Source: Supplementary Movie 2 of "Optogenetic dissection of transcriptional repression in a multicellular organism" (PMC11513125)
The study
The authors combine live imaging, light control of protein localisation and modelling in early Drosophila melanogaster embryos to ask how the repressor Knirps controls transcription of its target, even-skipped stripes 4 + 6.

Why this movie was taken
It tests the light-control tool itself. The endogenous knirps gene carries two tags: a LlamaTag, which binds maternally supplied EYFP so that nuclear green fluorescence reports nuclear Knirps concentration, and LEXY, a blue-light-responsive domain meant to let light change the amount of Knirps in the nucleus. Only the green Knirps channel is shown, in one panel; transcription is not shown. Blue light (458 nm laser) is the perturbation, and it is also removed during the experiment; the text does not give the moment of removal. The printed clock is in minutes:seconds relative to the perturbation, from -04:20 to 11:55, with about 6.5 s between frames. Confocal imaging, 40x objective; scale bar 10 µm. The exact embryo stage is not stated for this movie.

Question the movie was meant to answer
Does nuclear Knirps fluorescence respond to changes in blue illumination, and if so in what way and how fast?

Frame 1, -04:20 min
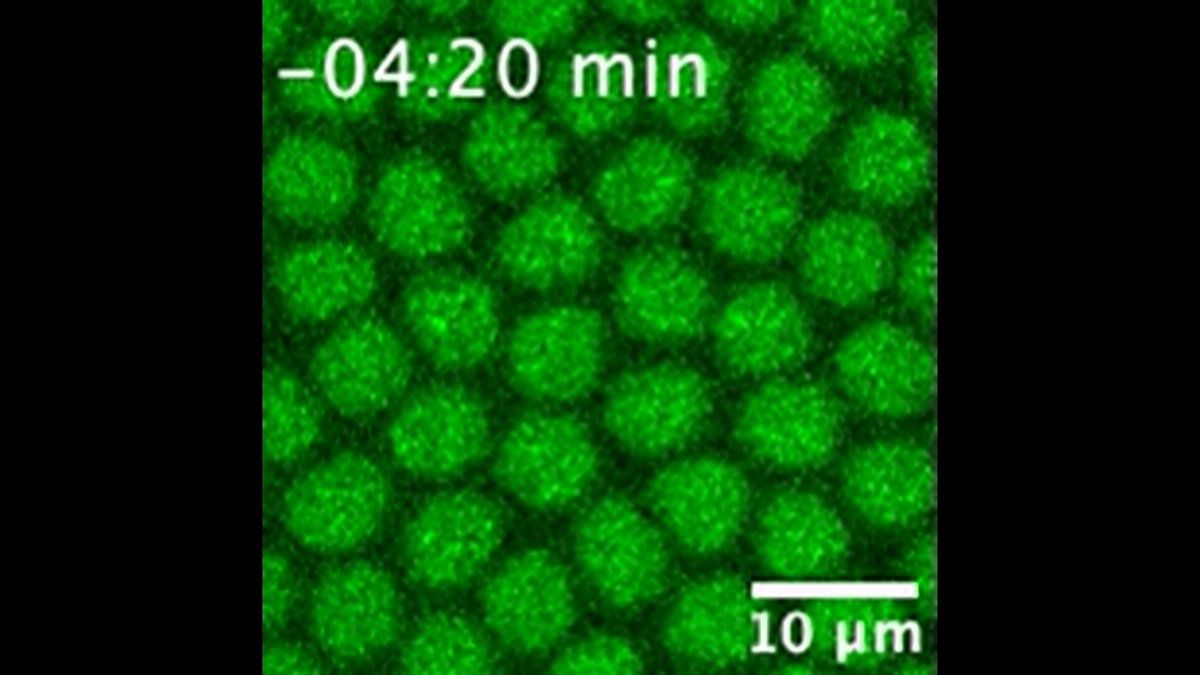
These are the nuclei of an early fly embryo, arranged in a single layer just under the surface. Knirps is a gap-gene repressor that enters these nuclei, binds enhancers such as even-skipped 4 + 6 and shuts down transcription. Here the LlamaTag on Knirps captures maternal EYFP in the cytoplasm and carries it into the nucleus as Knirps is imported, so nuclear signal follows Knirps concentration without waiting for a new fluorophore to mature, above some background from unbound EYFP. LEXY is known from other work to bury a nuclear export signal in the Jα helix of a LOV2 domain in the dark. Blue light partly unwinds that helix, and the CRM1 exportin can then carry the protein out; in darkness the domain refolds [PMC8387026]. The experiment asks whether this switch can pull Knirps out of nuclei, and how quickly.

Four minutes before the perturbation, import and retention dominate: every nucleus is clearly brighter than the cytoplasm around it, at similar levels across the field, so this patch probably lies within a Knirps expression domain. The round nuclei, about 5 µm across and about 6 µm from their nearest neighbours, are in interphase, probably of cycle 14, with intact envelopes, as regulated export requires. The fine speckle inside them is largely detector noise and cannot be read as Knirps clusters.

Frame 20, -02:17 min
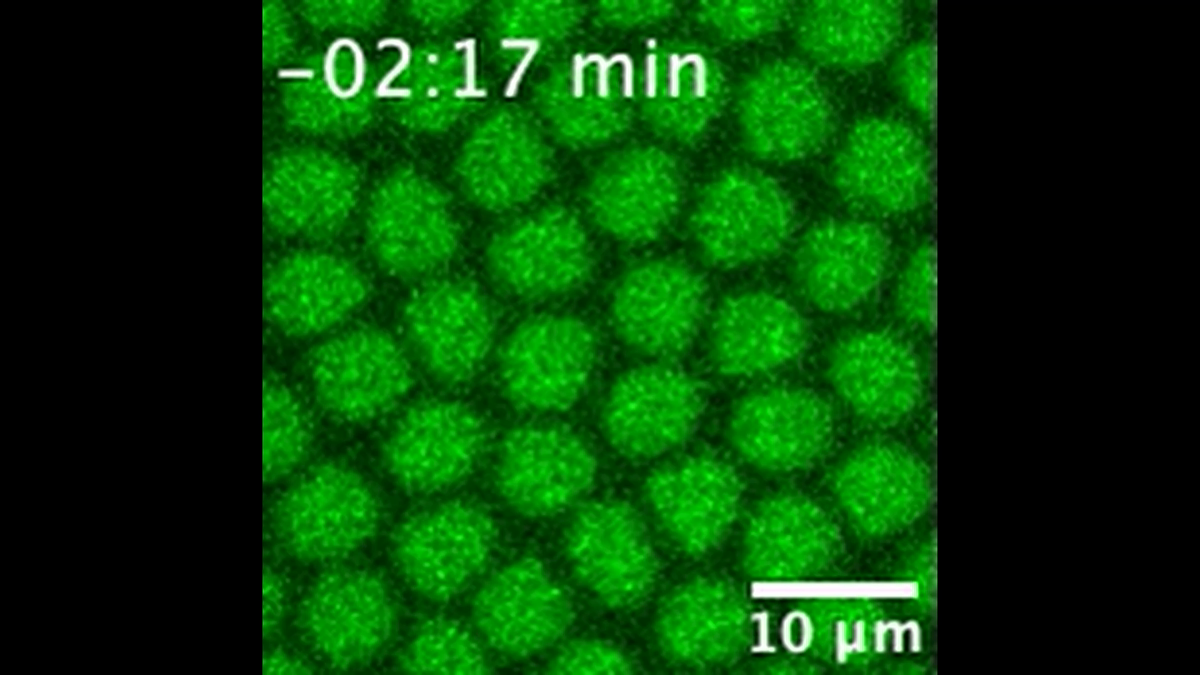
Knirps stays concentrated in the nuclei over these two minutes, at a level that ends only about 4% higher than it began. The gain is shared by nearly all nuclei and lasts, but it comes as one abrupt step near -02:43, with flat signal before and after. Knirps is probably still being made, imported, exported and degraded, and a slow surplus of import would be expected to show as a smooth climb; a small change of focus or of recording could explain the step instead. No decay shows.

This baseline matters for the test. The scanning needed to see EYFP neither bleaches it visibly nor empties the nuclei, so imaging alone does not appear to drive much LEXY export. That fits LOV2 absorbing blue light but little at the longer wavelengths probably used for EYFP, although a constant low level of activation cannot be excluded.

The nuclei shift together by less than a micron and change outline slightly, yet keep their neighbours and intact borders. They remain in interphase, with no sign that Knirps is leaving them.

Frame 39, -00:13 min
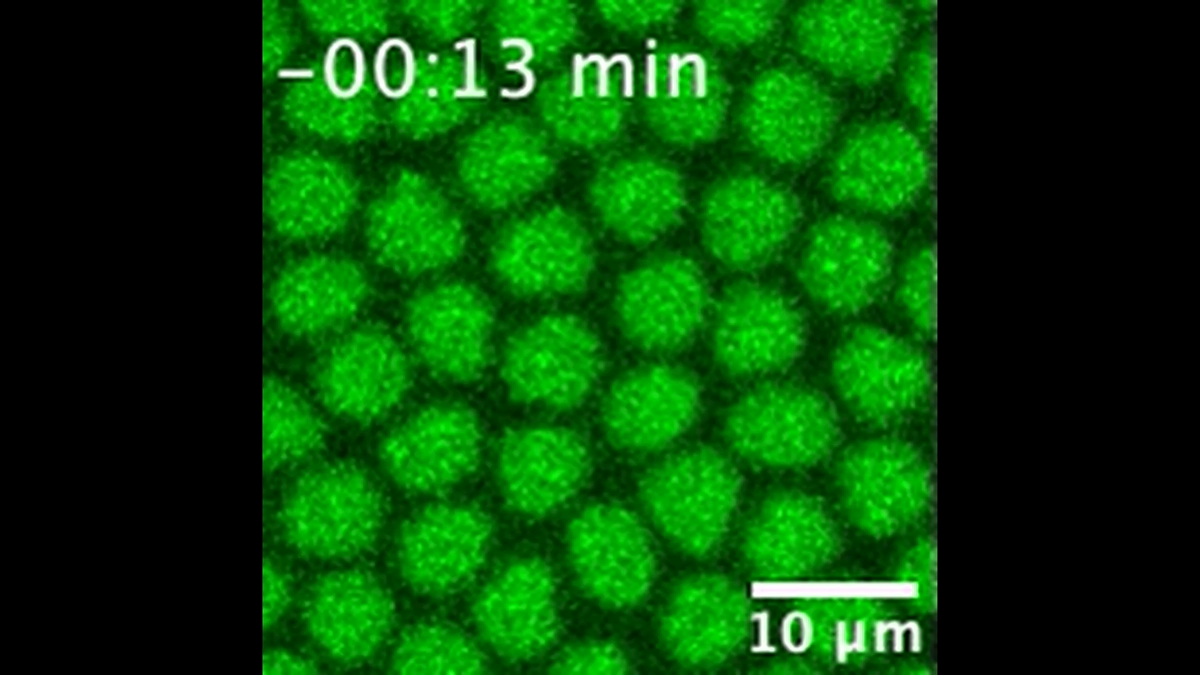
Knirps is still building up in the nuclei as the perturbation approaches. Nuclear signal is about 9% stronger than two minutes ago across the whole patch, well beyond the frame-to-frame flicker, while the cytoplasm hardly changes, so contrast between the two sharpens. Import of newly made Knirps is probably outpacing export and degradation, as expected while a gap gene is actively expressed: averaged over the four-minute baseline the gain is about 3% per minute, close to the rise of nuclear Knirps in the study's embryo that received no perturbation. Much of the gain arrives in abrupt steps near -01:31 and -00:20, however, so small changes of focus or of recording probably shape its timing.

Knirps is therefore not being lost before blue light arrives, and any light-driven export would have to reverse a slightly rising trend. The nuclei stay intact and in interphase, so no division is releasing Knirps into the cytoplasm.

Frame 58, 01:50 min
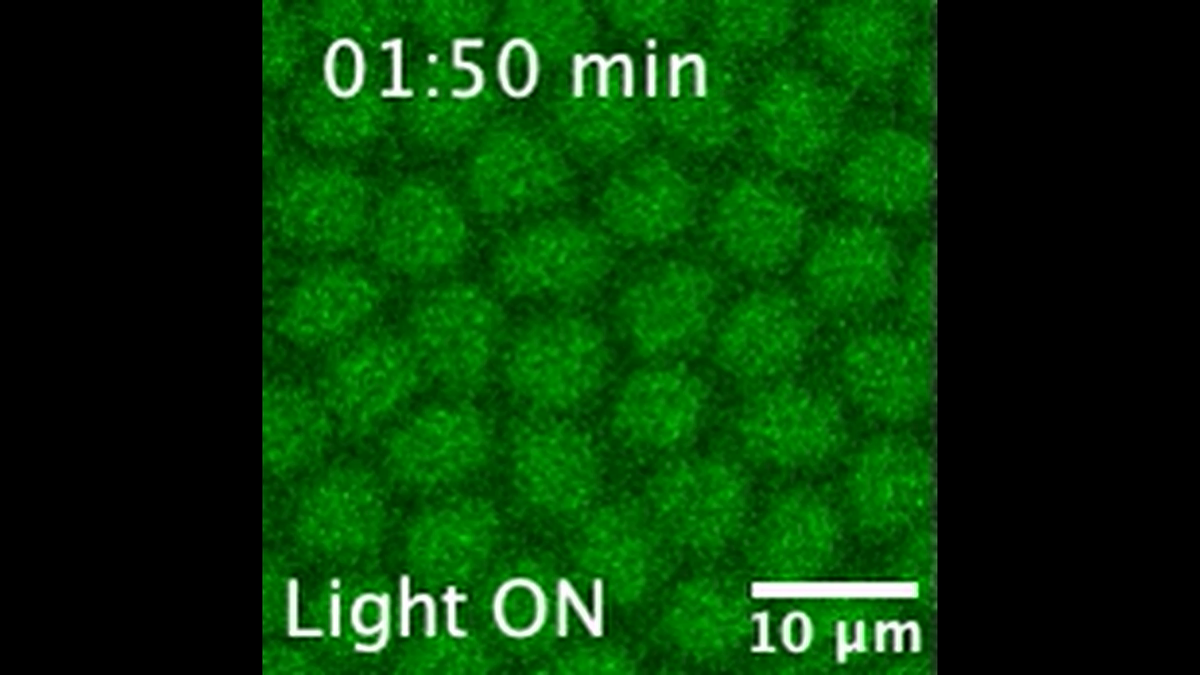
Blue light is driving Knirps out of the nuclei, and the exchange has already settled at a new, lower balance. Nuclear signal drops by about a tenth within about 6 s of light onset, half of the eventual loss is over by about 10 s and most of it by 26 s, leaving nuclei about 30% dimmer. It then stays low through 01:50. The speed fits LEXY unmasking its export signal and probably CRM1 carrying existing Knirps through the pores; degradation or halted synthesis would be expected to take minutes.

As nuclei dim, the cytoplasm between them brightens by about 15%, peaking at 13 s, which supports relocation. It then fades back most of the way by 01:50, and the field as a whole loses about a fifth of its signal. Exported Knirps probably spreads into cytoplasm above and below the imaged plane; some reversible or lasting bleaching of EYFP cannot be excluded, and the blue laser may itself add a little fluorescence.

Every nucleus responds together and to a similar extent, and all remain visible in interphase, so mitotic envelope breakdown is not the cause. The remaining nuclear signal probably combines Knirps still being imported or retained with unbound EYFP, so export reduces nuclear Knirps without necessarily eliminating it.

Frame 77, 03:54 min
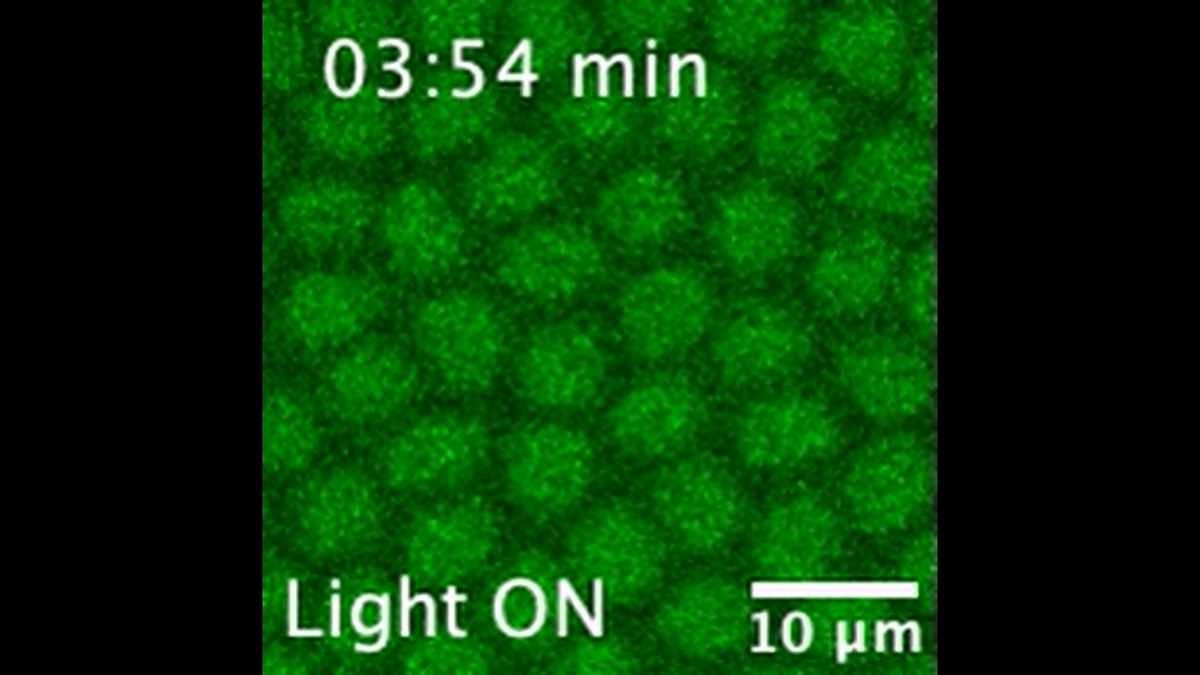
Knirps stays at its lowered nuclear level throughout these two minutes of continued blue light. Nuclear signal stays flat while the cytoplasm fades by only about 2%, and no group of nuclei recovers or empties ahead of its neighbours.

This plateau suggests that Knirps is still crossing the envelope in both directions, with import now matched by the stronger export. In other work, activated LOV2 falls back to its dark state within tens of seconds to a few minutes, so ongoing illumination is probably re-exciting it and keeping the export signal exposed. Newly made Knirps is not visibly refilling the nuclei, and the export machinery shows no sign of tiring. The absence of further nuclear dimming also argues against progressive bleaching or degradation as the main cause of the initial drop.

The nuclei themselves are changing: their cross-section shrinks by nearly a tenth and many become less round. Cycle-14 nuclei lengthen inward as cells form, which could narrow them in this plane, and loss of roundness also occurs in the study's embryo without the light perturbation, so light need not be the cause. They remain intact and in interphase, so regulated transport can continue.

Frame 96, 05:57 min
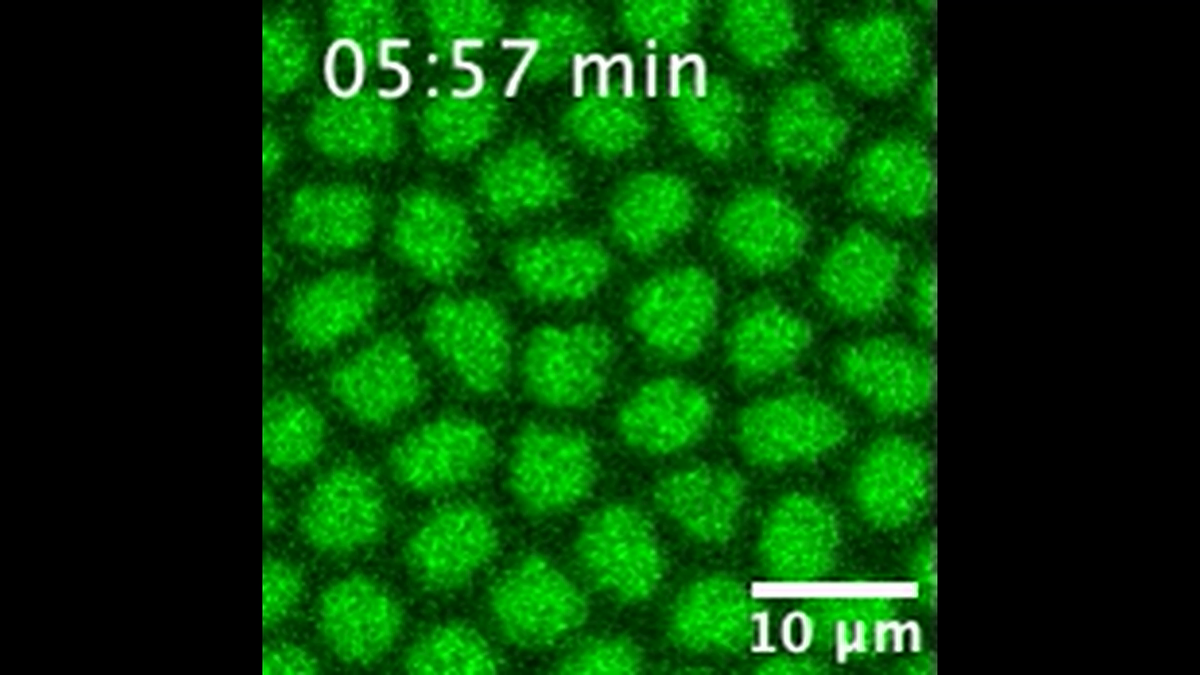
Knirps is returning to the nuclei now that blue light is off, so import and retention outweigh export again. The light ended between 04:33 and 04:39. By 04:39 every nucleus is already brighter, by more than a tenth; about half the lost signal is back some 20 s after light-off, and by 05:57 the nuclei have regained their pre-light level. The cytoplasm between nuclei darkens gradually over the first half minute, as expected if the exported pool is being carried back in.

Underneath, LOV2 is probably relaxing and re-covering the export signal, so Knirps that enters is no longer quickly sent out. Refilling takes about twice as long as emptying, perhaps because each LEXY must first revert in the dark before import can build up a surplus; bright light, by contrast, switches most molecules almost at once. Another LEXY-tagged regulator in fly embryos, Twist, needed about 4 min for full recovery [PMC8387026].

Such rapid recovery, too quick for new synthesis to be the likely source, together with the opposite change in the cytoplasm, argues that the earlier loss was mostly reversible relocation rather than lasting bleaching or degradation. The nuclei recover nearly together, although one lags and by 05:57 is almost a fifth fainter than the rest; it is probably partly out of the focal plane. All remain in interphase, so rebuilding envelopes after division cannot explain the return.

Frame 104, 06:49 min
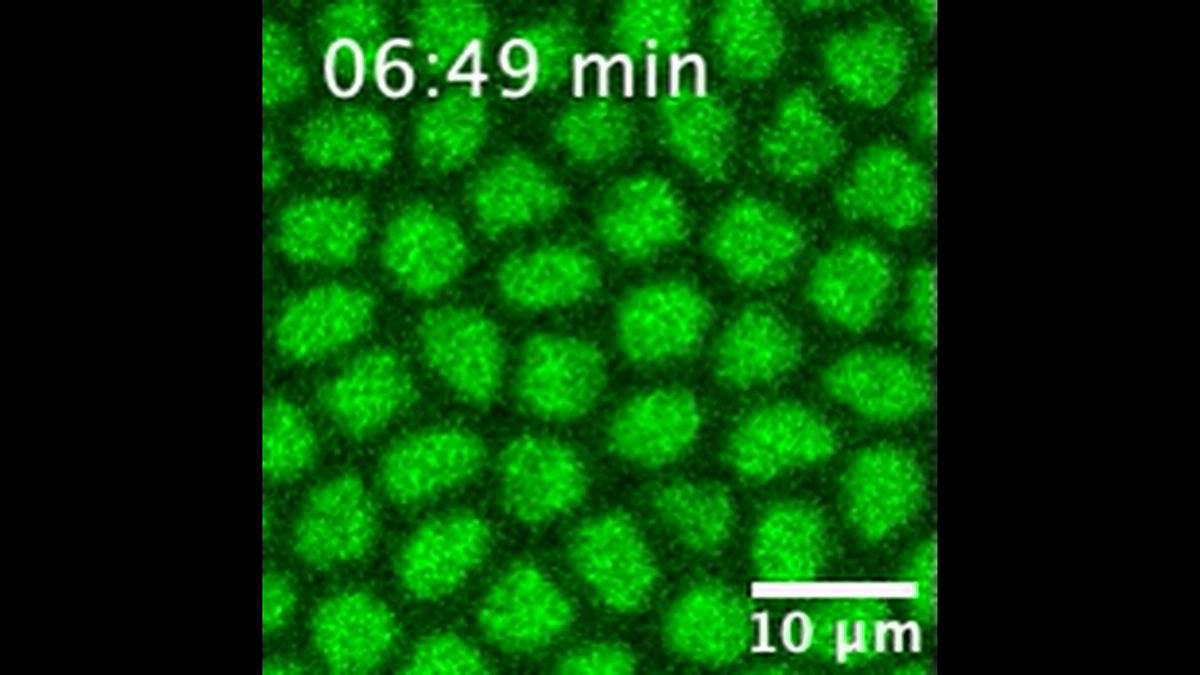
Knirps is still accumulating in the nuclei, but slowly, now that the exported pool has largely returned. Over these 50 seconds nuclear signal climbs about 4% and passes its pre-light level, while the cytoplasm stays as dark as at any time in the movie, so the contrast between the two reaches its highest value. The fast refilling took place within about the first minute after the light went off. Most LEXY has probably closed again by now, and the pool available for re-import has shrunk, so net entry slows even though individual molecules presumably keep crossing the pores. The remaining rise could come from LOV2 still reverting or from newly made Knirps.

The one nucleus that lagged fades further relative to its neighbours, to about three quarters of their signal by 06:23, and stays so. A second, near the edge of the field, is also somewhat fainter. Since the surrounding nuclei keep brightening and the whole layer is shifting by almost a micron, these nuclei are probably slipping out of the focal plane rather than exporting Knirps on their own. The others stay intact and in interphase.

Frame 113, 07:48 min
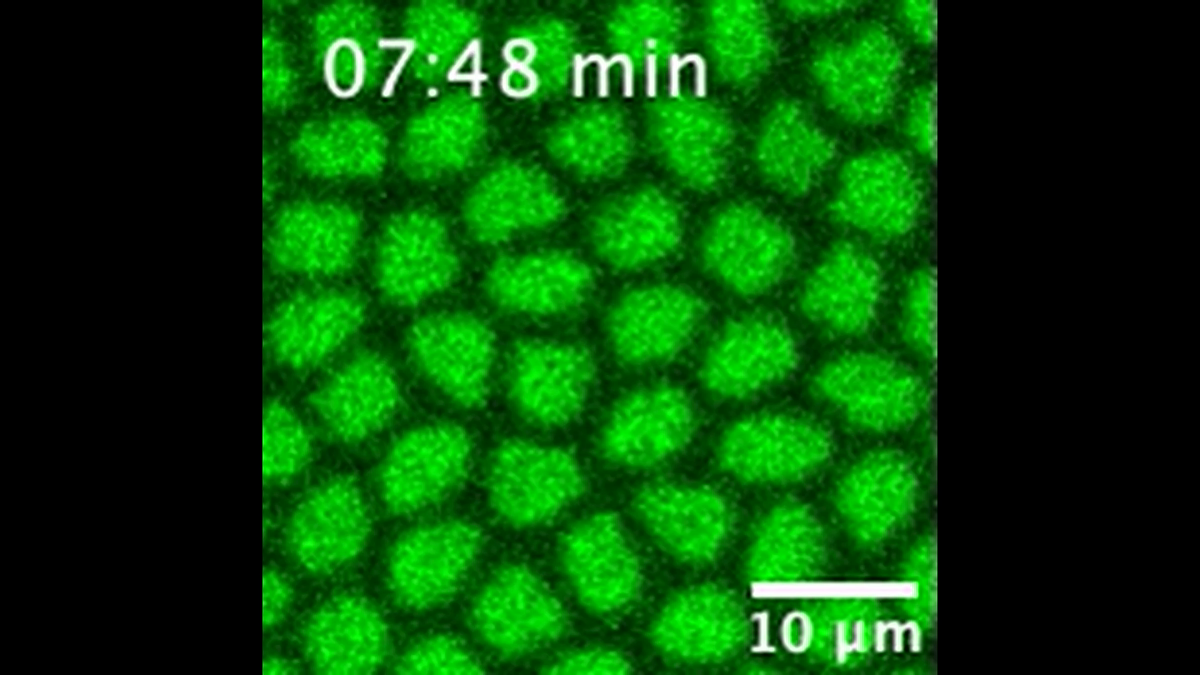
Knirps signal is rising again, and now in both compartments: over this minute nuclei brighten by about 6% and the cytoplasm between them by about 9%. Re-import alone would raise the nuclei and drain the cytoplasm, so the refilling of the first minute is no longer the main process. Continued synthesis of Knirps is a likely source, since other Knirps embryos in the study gain signal through this stage without blue light; a shift in the optical section could contribute as well.

The nucleus that had faded brightens again from about 07:09 and nearly matches its neighbours by 07:48, growing in apparent size as it does so. That supports the earlier reading that it had slipped partly out of the focal plane: blue-light export should act on all nuclei alike, and one nucleus losing and regaining Knirps by itself is unlikely. The second faint nucleus stays at about four fifths of the others. The layer keeps shifting slightly, probably through movements of the cortical cytoplasm, while nuclei keep their neighbours and remain in interphase.

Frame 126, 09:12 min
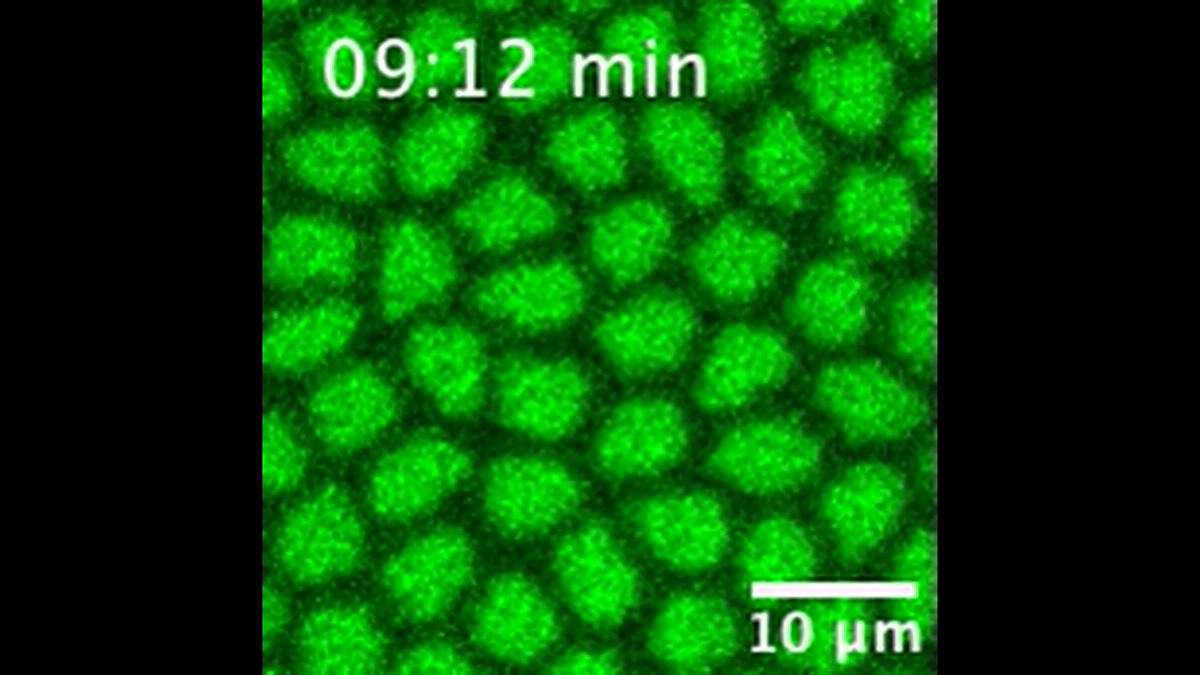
Knirps is reaching its plateau in the nuclei: signal gains another 2%, mostly before about 08:10, and then stays flat, so import and retention now match export, degradation and any new synthesis. The cytoplasm keeps brightening by about 7%, so its contrast with the nuclei slowly falls. The dark state has lasted more than four minutes, so most LEXY has probably closed again, with its export signal hidden. The steady nuclear level also suggests that the imaging light is not noticeably reopening it, as in the baseline before blue light. The cytoplasmic gain may be Knirps made but not yet imported, or blurred light from nuclei as they move within the section.

The nucleus that had faded and recovered still matches its neighbours, and the second faint one recovers too by 09:12, which further supports focal shifts rather than local losses of Knirps.

The nuclei drift together by somewhat less than a micron and several change outline, probably as the cortical cytoplasm and cytoskeleton push on them. They keep their neighbours and remain in interphase, so Knirps stays under the control of pore transport.

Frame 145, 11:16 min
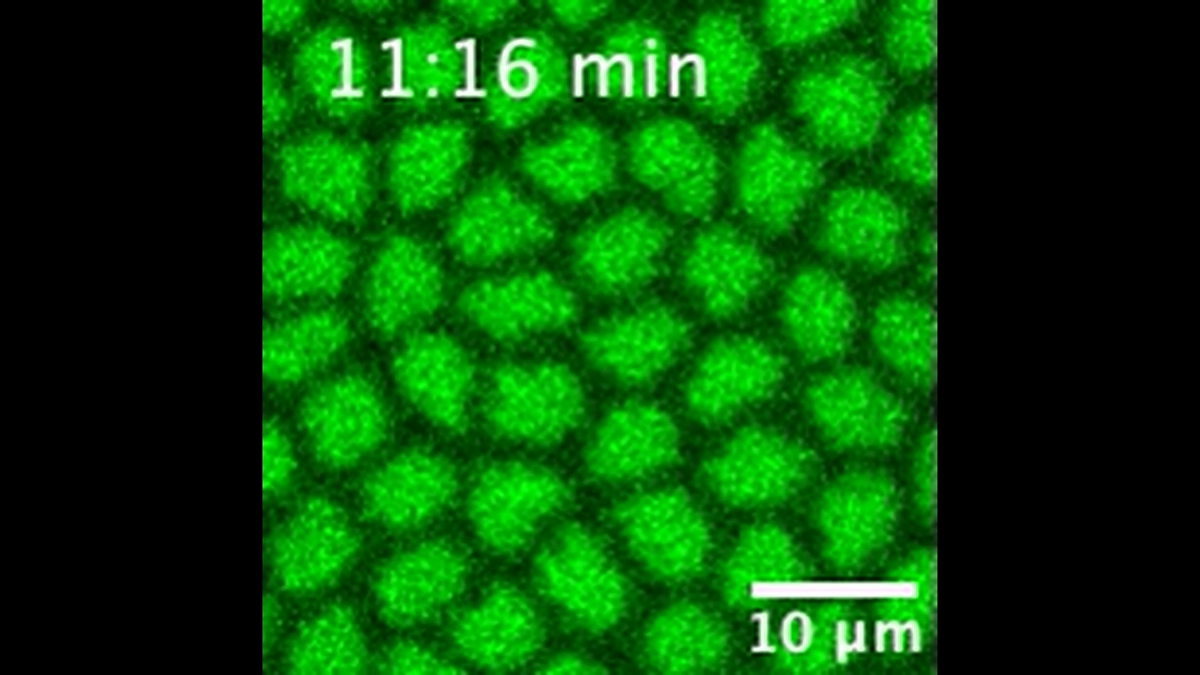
Knirps remains concentrated in the nuclei more than six minutes after the blue light went off. Nuclear signal stays within 2% of its plateau, so the balance between import, export and turnover inside the nuclei is stable in the dark. The cytoplasm, however, brightens by a further 3%, continuing a slow climb, and nuclear contrast softens steadily as a result. Sudden export is unlikely, since nothing here resembles the steep, synchronous drop under blue light. In the study's embryo without the light perturbation the cytoplasm also brightens late in cycle 14 while nuclei level off, so the drift is probably developmental or optical rather than a late effect of light.

The steady nuclear level suggests that the returned Knirps is being retained rather than rapidly lost, although these frames cannot show whether it again binds enhancers or represses even-skipped.

The nuclei drift together by about a micron and some become more irregular in outline. One shows an indentation that comes and goes, at 09:32, at 10:30 and again at 11:16, when it looks lobed. Cytoskeletal forces or a slightly different optical section could cause this. Their borders persist and none divides, so Knirps probably remains under pore control.

